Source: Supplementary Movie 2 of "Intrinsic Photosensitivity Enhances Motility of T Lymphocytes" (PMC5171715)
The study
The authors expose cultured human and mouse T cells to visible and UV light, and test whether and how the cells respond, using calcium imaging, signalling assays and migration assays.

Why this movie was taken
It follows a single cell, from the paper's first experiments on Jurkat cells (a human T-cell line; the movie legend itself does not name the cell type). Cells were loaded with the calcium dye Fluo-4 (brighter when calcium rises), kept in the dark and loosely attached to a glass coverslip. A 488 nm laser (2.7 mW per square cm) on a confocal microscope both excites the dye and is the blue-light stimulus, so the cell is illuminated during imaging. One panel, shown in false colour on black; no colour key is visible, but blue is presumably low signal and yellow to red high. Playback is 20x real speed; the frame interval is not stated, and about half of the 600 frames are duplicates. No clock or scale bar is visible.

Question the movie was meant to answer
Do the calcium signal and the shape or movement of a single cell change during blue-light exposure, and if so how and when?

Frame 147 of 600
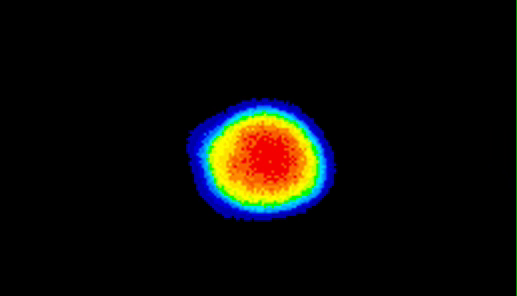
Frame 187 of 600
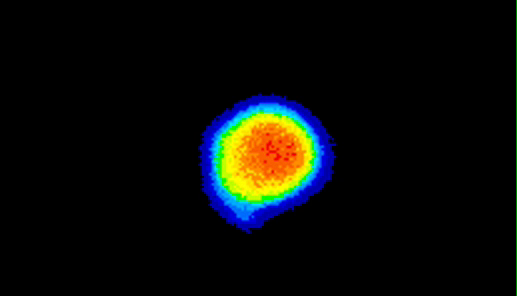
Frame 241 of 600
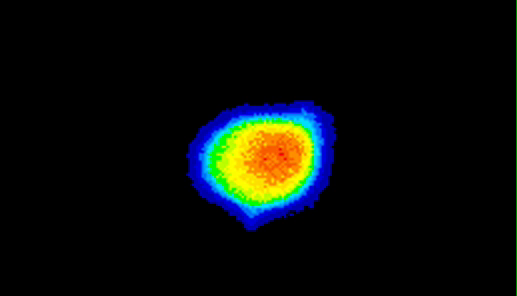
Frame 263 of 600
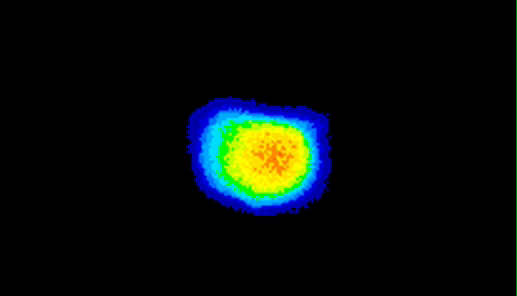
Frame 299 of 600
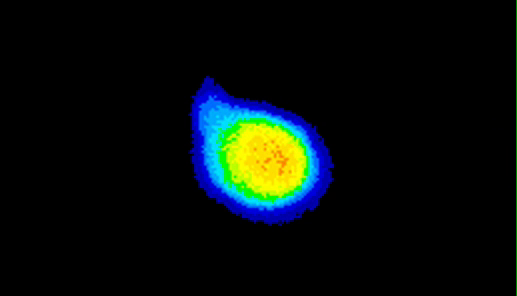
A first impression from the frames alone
The main protrusion alternates between two sides of the cell at roughly even intervals, becoming more nearly opposite each time. Seen: the dominant outgrowth is on one flank at about frame 147, on the lower side at about 206-223, back toward the first side at about 291-299, on the lower side again at about 359-376, and on the opposite pole at about 411-431. By eye the maxima are about 55-85 frames apart, and the angle between successive sites grows from about a right angle to nearly opposite. The notes call this unstable exploration, but it could be a slow cortical oscillator. Known: blood and connective-tissue cells can show periodic, calcium-sensitive cortical contraction when microtubules or adhesion are weak. Inference: sustained calcium may have put the actomyosin cortex of a loosely attached T cell into a pole-to-pole oscillation. Five episodes in one cell cannot exclude chance, and real times are unknown.

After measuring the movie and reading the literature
Lit T cell's main bulge keeps switching sides
After blue light raised its calcium, one T cell (1 of 1 followed long enough) had its main bulge appear at five successive places about 57 to 88 seconds apart, but bulges drifted, overlapped and later multiplied, so this looks like irregular protrusion turnover and is not shown to be a pole-to-pole oscillator.

What the claim needs and lacks comes first. A light-driven cortical oscillator would need several lit cells followed for many minutes, unlit cells for comparison, and a view or perturbation of the cortex. None is available: one cell was followed long enough, and no cause can be tested.

The cell is a Jurkat T cell that starts round, fills with calcium within about 50 s of blue light, and then pushes out protrusions. The reader saw the main protrusion swap sides at even intervals. In the margin kymograph it does: maxima at frames 144, 213, 288, 376 and 433 point to 165, 260, 140, 275 and 105 degrees, 57-88 frames apart, with steps rising from 95 to 170 degrees. Four of the five sites survive an inner contour; the first does not. Figure 1a shows the same cell, and its stated seconds match frame numbers, so these are seconds.

The sequence is less orderly than described. A lobe at frame 244 was left out and one ridge slides sideways. Two or more lobes coexist in 32-56% of frames in the stretch, and in most frames later.

The oscillator reading is not supported. The full-margin autocorrelation has no recurrence, opposite lobes are correlated at zero delay, and opposite sides tend to grow together. Net lopsidedness recurs near 160 s (P 0.04-0.07), but not on the inner contour. Against non-periodic random shapes, evenness is borderline (P=0.053), the rising angle slightly unusual (0.039), and the mean step ordinary (0.29), all uncorrected and on a chosen stretch.

My first draft favoured competing protrusions. The test went mostly against it: overlap is no rarer than in surrogates at two of three cut-offs. I have dropped inhibition from the explanation.

Movie 3's top cell is this same cell (r=0.82). Transmitted light there shows real lamellae and a tapered tail, but adds no repeat. Both neighbours change dominant site irregularly, in records too short to test a rhythm.

Best supported is irregular turnover of partly concurrent lamellipodia, as modelled for transient lamellipodia in other cells. Calcium dye is lower when protrusion is large (r=-0.52, P<0.05 in one of three readouts), but flattening could cause it.

The paper prints several of these shapes and calls them lamellipodia; none of its five figures analyses their order or timing. What is left as new is a set of timings and angles in one cell.

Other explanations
1. Pole-to-pole actomyosin oscillator (about 7%). For: first-mode recurrence near 160 s (about two cycles), fairly even intervals, rising angle. Against: lost on inner contour; opposite lobes coexist and grow together; protrusions look like lamellae. No cortex readout.
2. Pacing by calcium (about 8%). For: Fluo-4 peaks near 240, 340, 417, 496, 586 s; autocorrelation peak 84-88 s; level low when protrusion is high, r=-0.52, P=0.043. Against: centre-only P=0.10 and total P=0.11; further peaks at 186 or 204 and 532 break the regular spacing; the 417 s peak sits on, not between, protrusion maxima (423-433); a flattening body changes confocal signal.
3. Serial mutual inhibition of protrusions (about 6%). For: 6 px concurrency test, neighbouring-sector anticorrelation. Against: 8 and 10 px tests and positive opposite correlation.
4. Lateral membrane wave (about 4%). For: drift over about 100 s. Against: one ridge; later lobes move differently.
5. Imaging or display artefact (about 3%). Threshold, focus and out-of-plane lobes matter, but transmitted light shows the same protrusions.

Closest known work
Nearest: PMC3914813 (opened, passages): transient lamellipodia that appear and retract in all directions, last about 30 s to minutes and arise randomly from excitability; cites protrusions travelling along the perimeter. Same: time scale, irregularity, lateral drift. Differs: model and other adherent cells. Left as new: only timings and angles for one lit Jurkat cell.
PMC2668753 (opened, passages): ordered Dictyostelium pseudopods; splits alternate at about 55 degrees, de novo 101+/-49 degrees, 15 s interval. Differs: amoeba, faster.
PMC3310873 (opened, passages): excitable cortex with inhibition and memory gives zig-zag return without a clock. Differs: amoeba and model; inhibition not supported here.
PMC7725310 (opened, passages): a first pseudopod inhibits a second, in several species including neutrophils. Differs: my concurrency test gave mixed results.
PMC8982894 (opened, passages): cortical contraction waves of 80-150 s in mouse embryos. Differs: regular waves, not lamellae.
PMC10641176 (opened, passages): calcium oscillations in Jurkat; shape not in passages read.
PMC5171715: source, opened. Lymphoblast and cell-fragment oscillation papers recalled from memory were searched for and not found.

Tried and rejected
Duplicate removal (none in main movie; about every third frame in Movie 3). Full-margin autocorrelation: no recurrence. First-mode recurrence: borderline, contour-dependent. Interval and angle surrogates: borderline evenness and rising angle, ordinary mean angle. Calcium antiphase: P 0.04-0.11. Competition between lobes: not supported at 2 of 3 cut-offs, opposite growth positive. Movie 3's top cell as a repeat: same cell.

